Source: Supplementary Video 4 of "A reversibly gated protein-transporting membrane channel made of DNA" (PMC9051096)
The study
The authors build a large square channel from folded DNA (LGC), designed with a hinged lid worked by DNA key strands and with cholesterol anchors meant to attach it to lipid membranes. They test it on giant unilamellar vesicles (GUVs), cell-free artificial lipid vesicles made from POPC.

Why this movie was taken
It is one of a set of dye-influx assays comparing channel versions. Here the channel is LGC-C, assembled with its lid closed, carrying cholesterol (+chol), with no key added. Red is Atto633, a small dye that cannot cross membranes by itself, supplied in the solution outside the vesicles; green is the fluorescently labelled channel (Cy3). Single merged panel, laser scanning confocal, 40x objective, about 32 °C. There are 13 frames over 3 h (about 15 min apart if evenly spaced); the printed clock is hh:mm. A scale bar is drawn, but its length is not stated for this movie.

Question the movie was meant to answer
Where do the labelled channel and the dye lie relative to the vesicles, and does either distribution change over 3 h?

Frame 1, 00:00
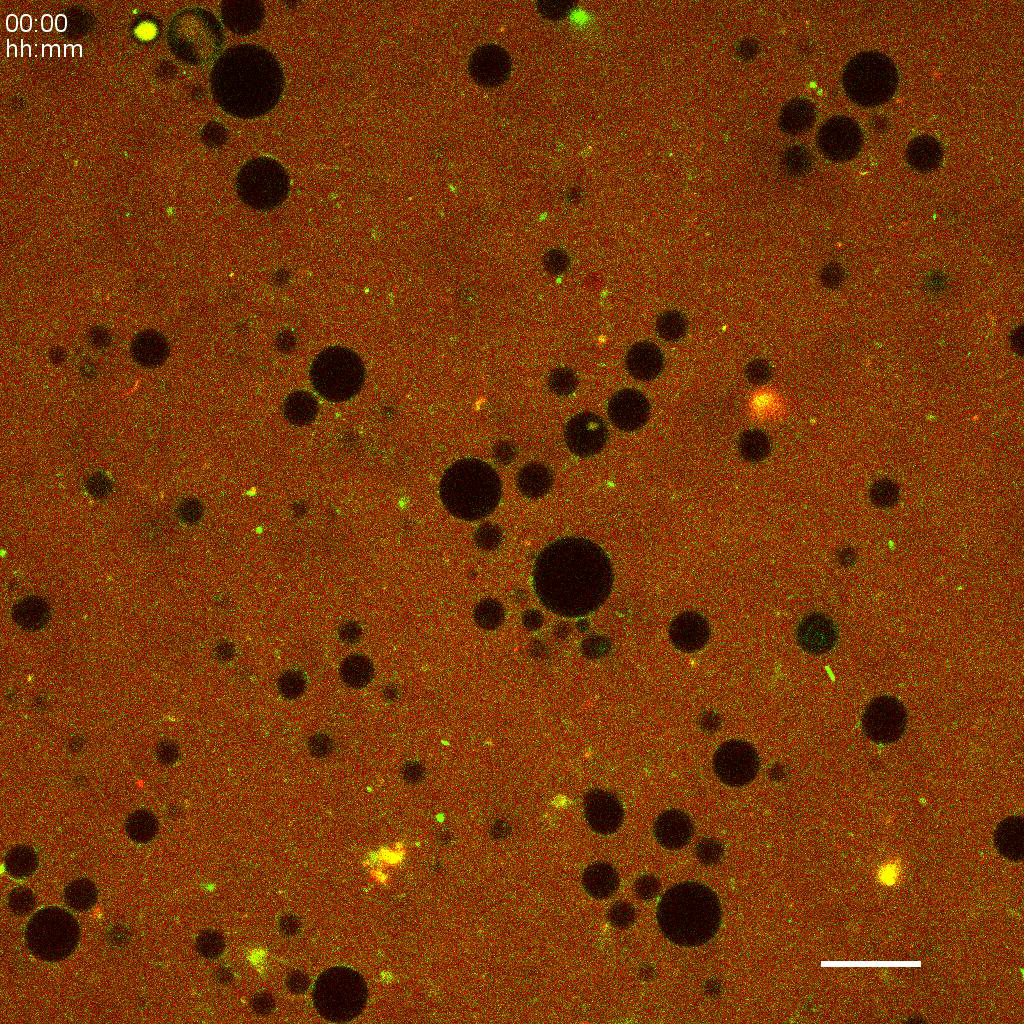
The system is a cell-free membrane barrier: giant vesicles whose POPC bilayer separates a dye-free lumen from a bath containing Atto633, which cannot cross the bilayer unaided. The DNA channel, LGC-C, is meant to anchor through its cholesterols and span the bilayer as a wide pore. Its hinged lid was assembled shut and no key strand is present, so the test is whether a closed, membrane-anchored channel keeps the dye out, or leaks around or through the lid. If dye passed, it would diffuse down its gradient and a lumen would fill toward the bath level.

At time zero the barrier is intact in nearly all vesicles: the larger lumens are dark against a dye-filled bath. Much of the Cy3-labelled channel is still in solution, as diffuse signal and bright specks, probably clustered, cholesterol-bearing DNA; some larger clumps also carry dye signal. Membrane binding is only beginning or weak, with faint, patchy Cy3 on some rims and across the face of a few vesicles, probably where the focal plane grazes the membrane. Small greyish vesicles may look part-filled simply because out-of-focus bath overlaps them.

Two neighbours near a corner already have signal inside. The smaller holds a body brighter than the bath in both labels, which points to enclosed labelled material rather than influx. The larger shows bath-like dye and Cy3 behind a dark crescent, so it may be leaky, folded around bath, or overlapped by it.

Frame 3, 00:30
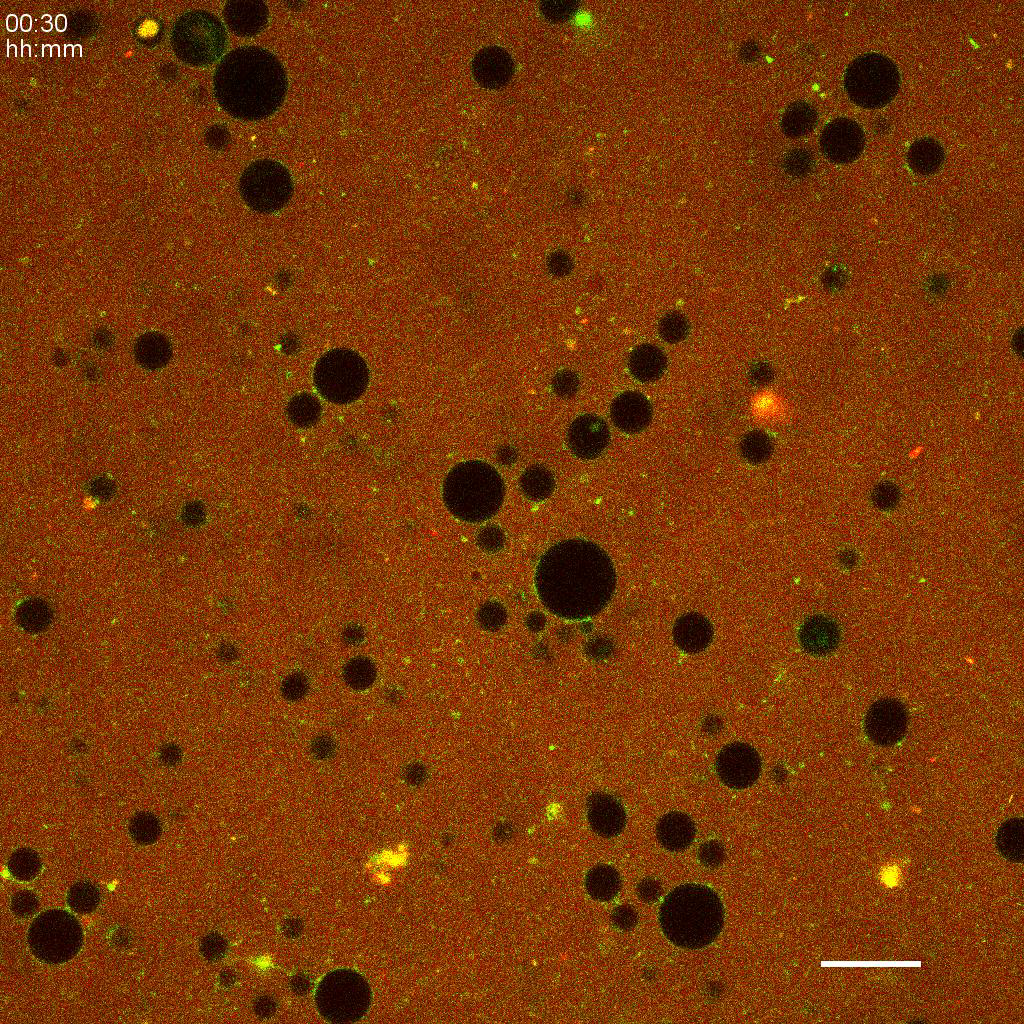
The bilayers are slowly collecting channel while still holding back the dye. Cy3 now traces more of the rims of the larger vesicles as a thin, broken line, on average about 1.4 times the bath signal against 1.2 at the start, and brightest at the base of the largest one where small neighbours touch it. The cholesterols are probably capturing channels as they diffuse in from the bath, with clusters landing as patches; at contacts, two coated membranes may add up, or channels may bridge them.

The larger lumens stay as dark as at the start. This is too early to credit the lid: in the companion movie of the open-lid LGC-O, the medium and large vesicles were also still dark at this time. The lid may be blocking the dye, the channels may lie on the surface without spanning the bilayer, or too few may yet be in place; rim signal cannot separate these.

The larger corner vesicle has been losing its internal signal since the start, with Cy3 and dye falling together and its dye now about a third of the bath level. Loss against the gradient argues against a simple leak; bath in a fold or overlapping the vesicle that moved out of the focal plane fits better.

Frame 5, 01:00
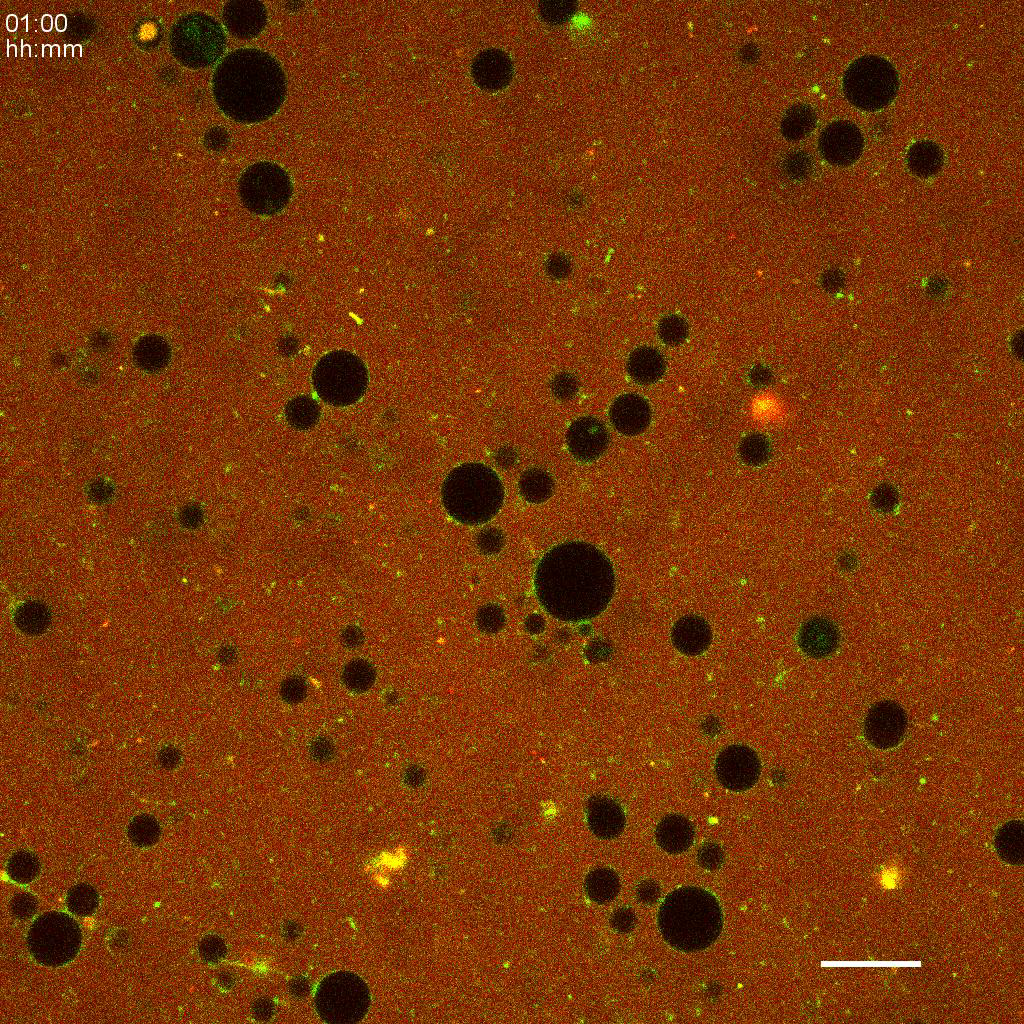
The closed-lid channels continue to build up slowly on the bilayers, with no sign that they have opened a route for dye. Cy3 rims on the larger vesicles are more complete than at 00:30. The spot at the junction of one touching pair, already faintly present then, has brightened, and Cy3 has strengthened on the side of a large vesicle facing its small neighbour, as expected if clusters lodge in these crevices or channels bridge two membranes. A clump low in the field now extends as a Cy3 strand toward the vesicles on either side of it. The bath's diffuse Cy3 is about a tenth weaker than at the start while Atto633 is unchanged. Capture by membranes and aggregates could do this, but bleaching or adsorption could too: in the companion movie without cholesterol, bath Cy3 falls further in the first hour with no coat forming.

Large lumens remain dark after an hour, and the vesicles keep their sizes, so the coating has not ruptured them. Two vesicles show patchy Cy3 across their faces yet little dye; one is the larger corner vesicle, whose bath-like dye has now cleared to a normal dark level. Because this Cy3 persists while similar-sized neighbours lack it, my grazing-membrane explanation is less secure; enclosed channel or membrane is also possible. Either way, channel signal there does not bring dye entry.

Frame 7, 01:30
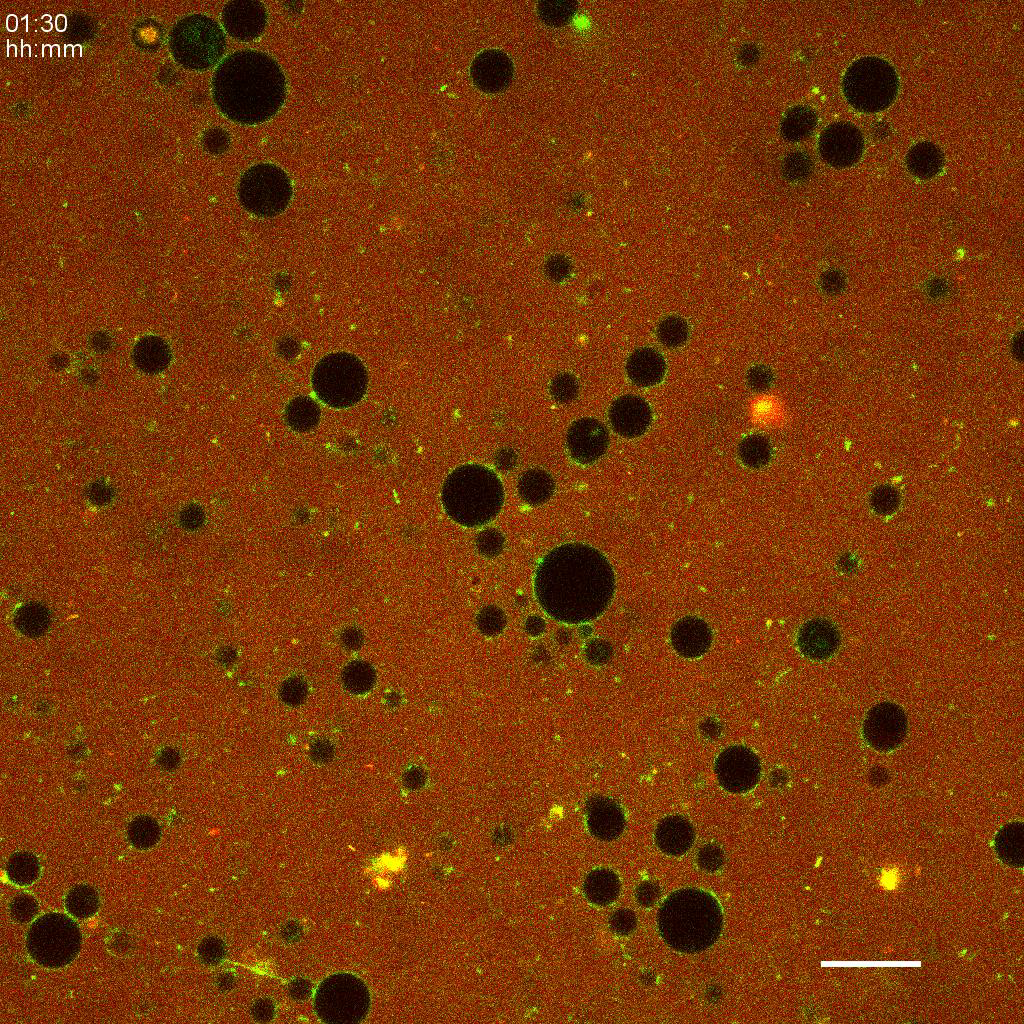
The closed channels keep accumulating on the bilayers, and the coat is becoming more complete. Cy3 now follows most of the largest vesicle's rim and that of its large neighbour, including stretches that touch no other vesicle, so anchoring does not depend on crevices or contacts. A new bright patch on the largest vesicle's flank probably marks a cluster that landed whole. The bright junction of the touching pair has stayed in place since 01:00, which suggests a stable deposit or bridge. Loading over more than an hour is slow; many specks remain in the bath, and in other cholesterol-bearing DNA structures aggregation can reduce membrane binding (PMC8707602), so clustering probably competes with it here.

The dye barrier has not changed: large lumens are as dark as before, even where the rim is best coated. More bound channel without entry still does not single out the lid, because in the companion movie of the open-lid LGC-O no well-resolved medium or large vesicle had filled by this time either. Closed channels, non-spanning channels and a slow first opening all remain possible. The two vesicles with Cy3 across their faces also still exclude dye.

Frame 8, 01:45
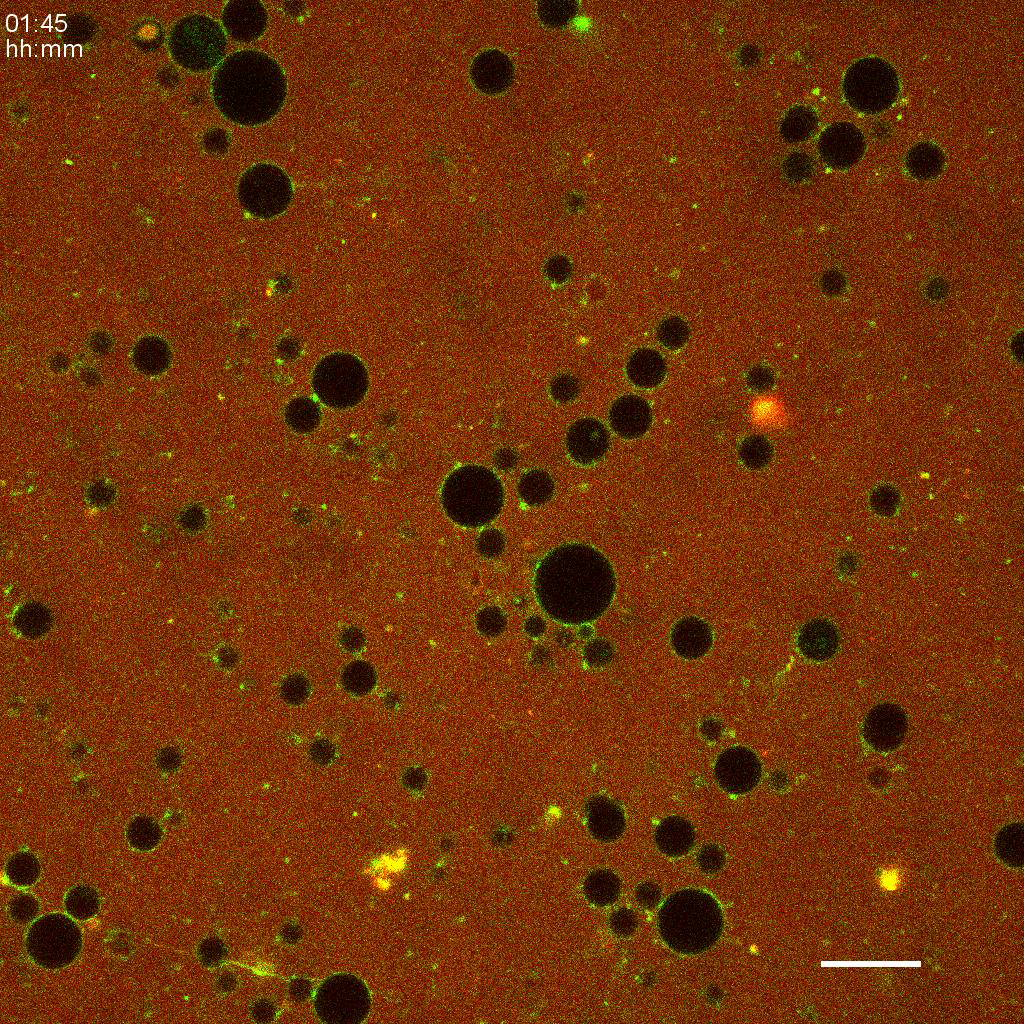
The closed channels are now reaching the membranes partly as ready-made clusters, and the dye barrier still holds. New Cy3 patches sit on the outer edges of several mid-sized vesicles, and a frayed Cy3 strand now reaches, or almost reaches, the rim of one of the two vesicles with signal across their faces. This strand did not drift in from the bath: it has stayed just off that vesicle since early in the movie, so it is probably held to the chamber floor or to something out of focus. Its near end has now gained a bright knot and stretched across the remaining gap. Exposed cholesterols may have caught the bilayer, though a passing cluster that stuck to the strand, or a chance swing, would look the same.

The even part of the coat has barely changed in this short interval. The flank patch on the largest vesicle is dimmer than at 01:30, by more than the slight dimming of the whole frame; it may have spread or partly left the focal plane. The bright junction of the touching pair persists.

Large lumens remain dark, including those with new patches, and the vesicle reached by the strand shows no dye filling. Cluster contact therefore has not visibly breached these bilayers.

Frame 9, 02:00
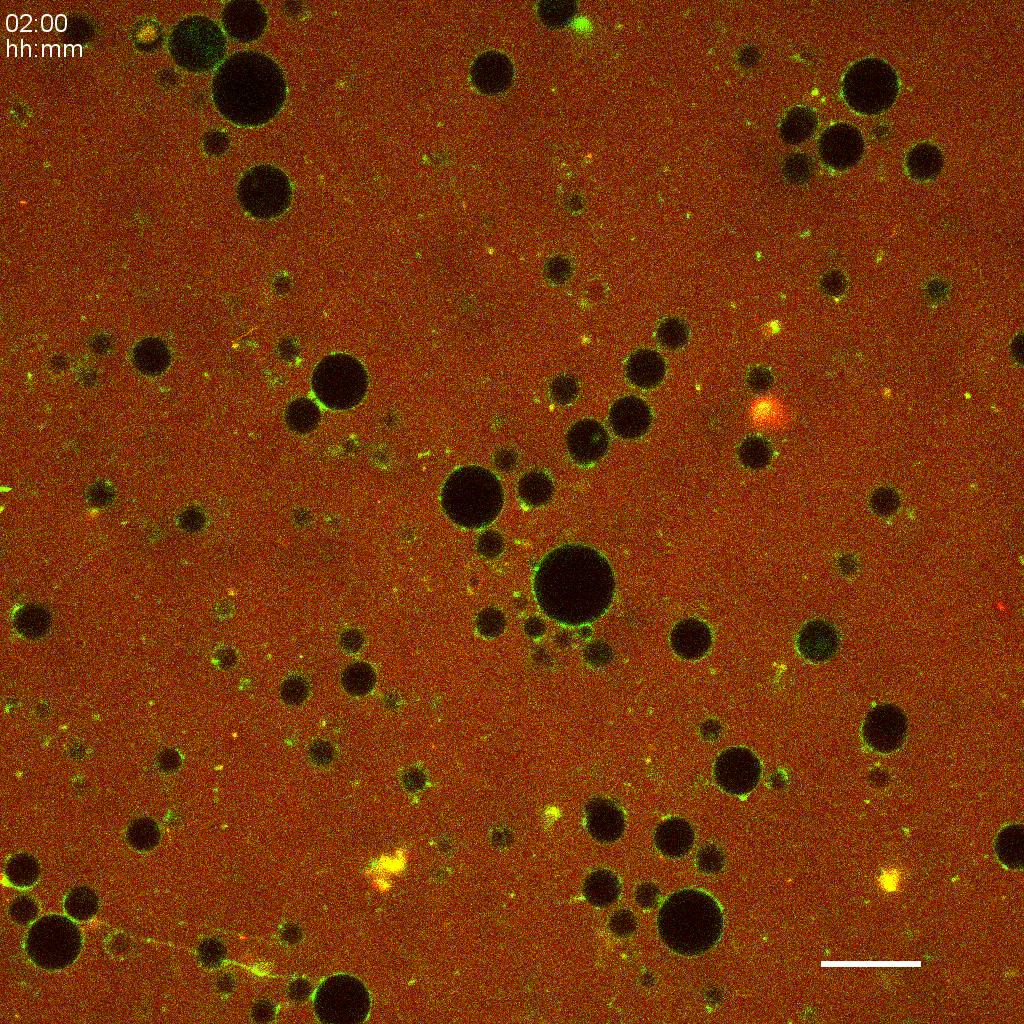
The membranes hold some channel clusters and lose others, while the finer coat continues to thicken and the dye stays out. The frayed Cy3 strand has drawn back from the face-labelled vesicle but stays at its old position beside it, now with a bright knot at its near end. Its contact was therefore brief or weak, not firm cholesterol anchoring, and the strand itself is probably tethered elsewhere. A patch beside a small vesicle has also gone. By contrast, the deposit at the touching pair's junction has lengthened along the contact, deposits at the base of two mid-sized vesicles persist, and a new speck sits on a neighbouring rim. Clusters probably stay only where enough exposed cholesterols insert, or where they wedge between membranes.

Several mid-sized vesicles now show more continuous Cy3 rims, and rims of the larger vesicles average nearly twice the bath signal. That is consistent with slow binding of single channels or small clusters, although a slight focus shift could contribute.

Large lumens remain dark after two hours. The vesicle the strand left also still excludes dye, so neither its contact nor its departure opened a lasting leak.

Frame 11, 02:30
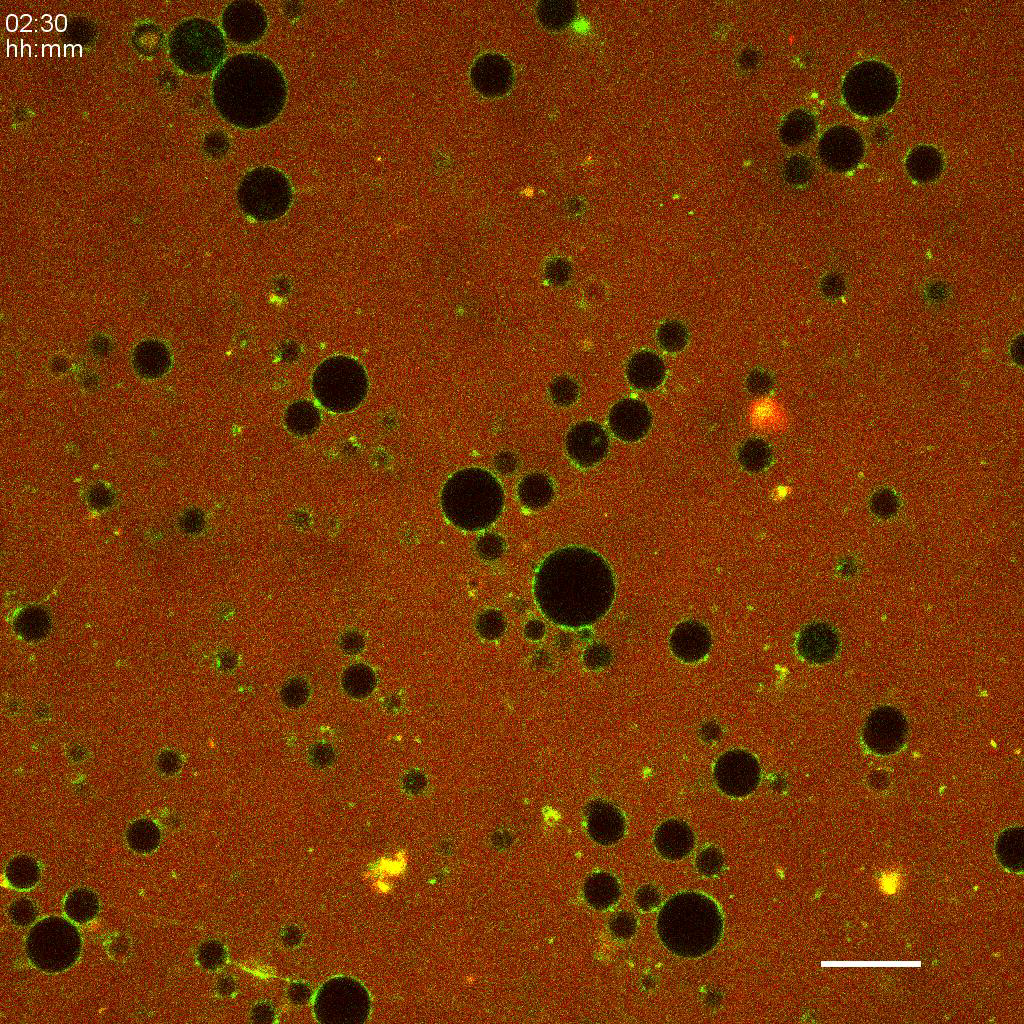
The closed channels go on coating the bilayers, and the barrier still excludes dye. Cy3 now forms a nearly unbroken rim on the largest vesicle, and a fuller one on several mid-sized vesicles. That fits continued capture of single channels or small clusters, although the gain over this half hour is about half that of the earlier ones.

Some larger deposits exchange while others hold. At the touching pair's junction, the extra length added around 02:00 has gone and a compact bright spot remains where it has been since the first hour, so a stable deposit or bridge there still fits, with looser material coming and going around it. A new bright spot sits between two vesicles in the chain. The patch at the base of a mid-sized vesicle beside the largest one's big neighbour persists, whereas a similar patch on a vesicle lower in the field has weakened.

The large lumens remain dark at two and a half hours, despite their fuller coats. In the companion movie of open-lid LGC-O, several vesicles had filled to the bath level by this time, so the lack of entry here now carries weight. The two face-labelled vesicles keep their Cy3 without filling with dye, so that signal is long-lived but is not accompanied by a detectable leak. Membrane binding alone is evidently not enough for dye entry, whether because the lid holds or because the channels do not span.

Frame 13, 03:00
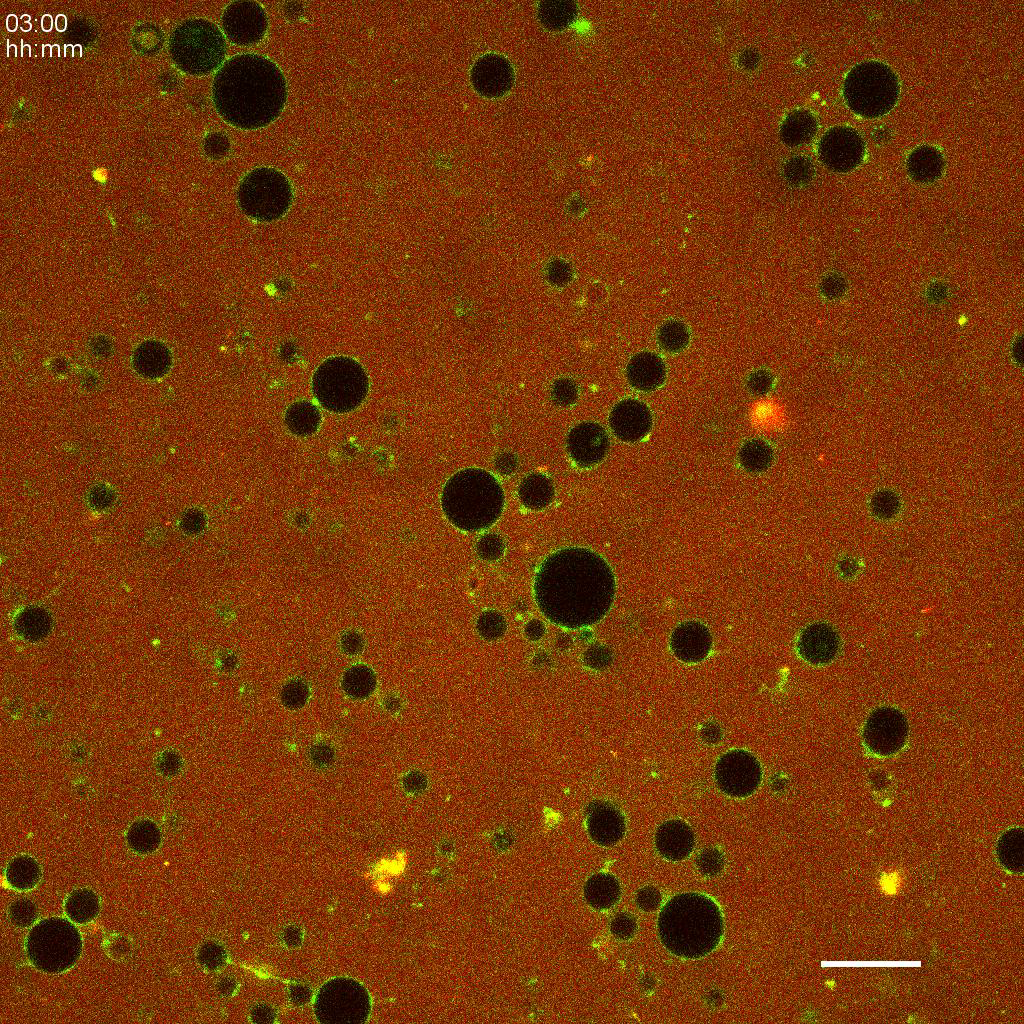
The finer channel coat is still growing, more slowly than in the first two hours, and the vesicles end three hours with their dye barrier intact. Rims on the larger vesicles average about twice the bath Cy3, a small further rise since 02:30; the largest vesicle has changed little since 02:00, but most mid-sized ones still gain. The diffuse Cy3 in the bath has been steady since about 01:00, so a falling supply of channel is not evident; a shrinking share of unclustered, bindable channel could slow binding, but this is a guess.

Larger clusters still come and go. The bright spot between two chain vesicles has gone, another sits on the outer edge of one of them, and new clumps lie beside two vesicles lower in the field. The spot at the touching pair's junction and the patch at the base of the mid-sized vesicle near the largest one's big neighbour are both still in place, so a few attachments last an hour or more.

Large lumens remain dark, and the two face-labelled vesicles still exclude dye. Membrane-bound LGC-C without key therefore gives no detectable influx here. In the companion movie of open-lid LGC-O, about a quarter of comparable vesicles (11 of 39) filled by three hours with rims no brighter than these. That favours a shut lid over mere lack of binding, although different insertion in the two preparations is not excluded.

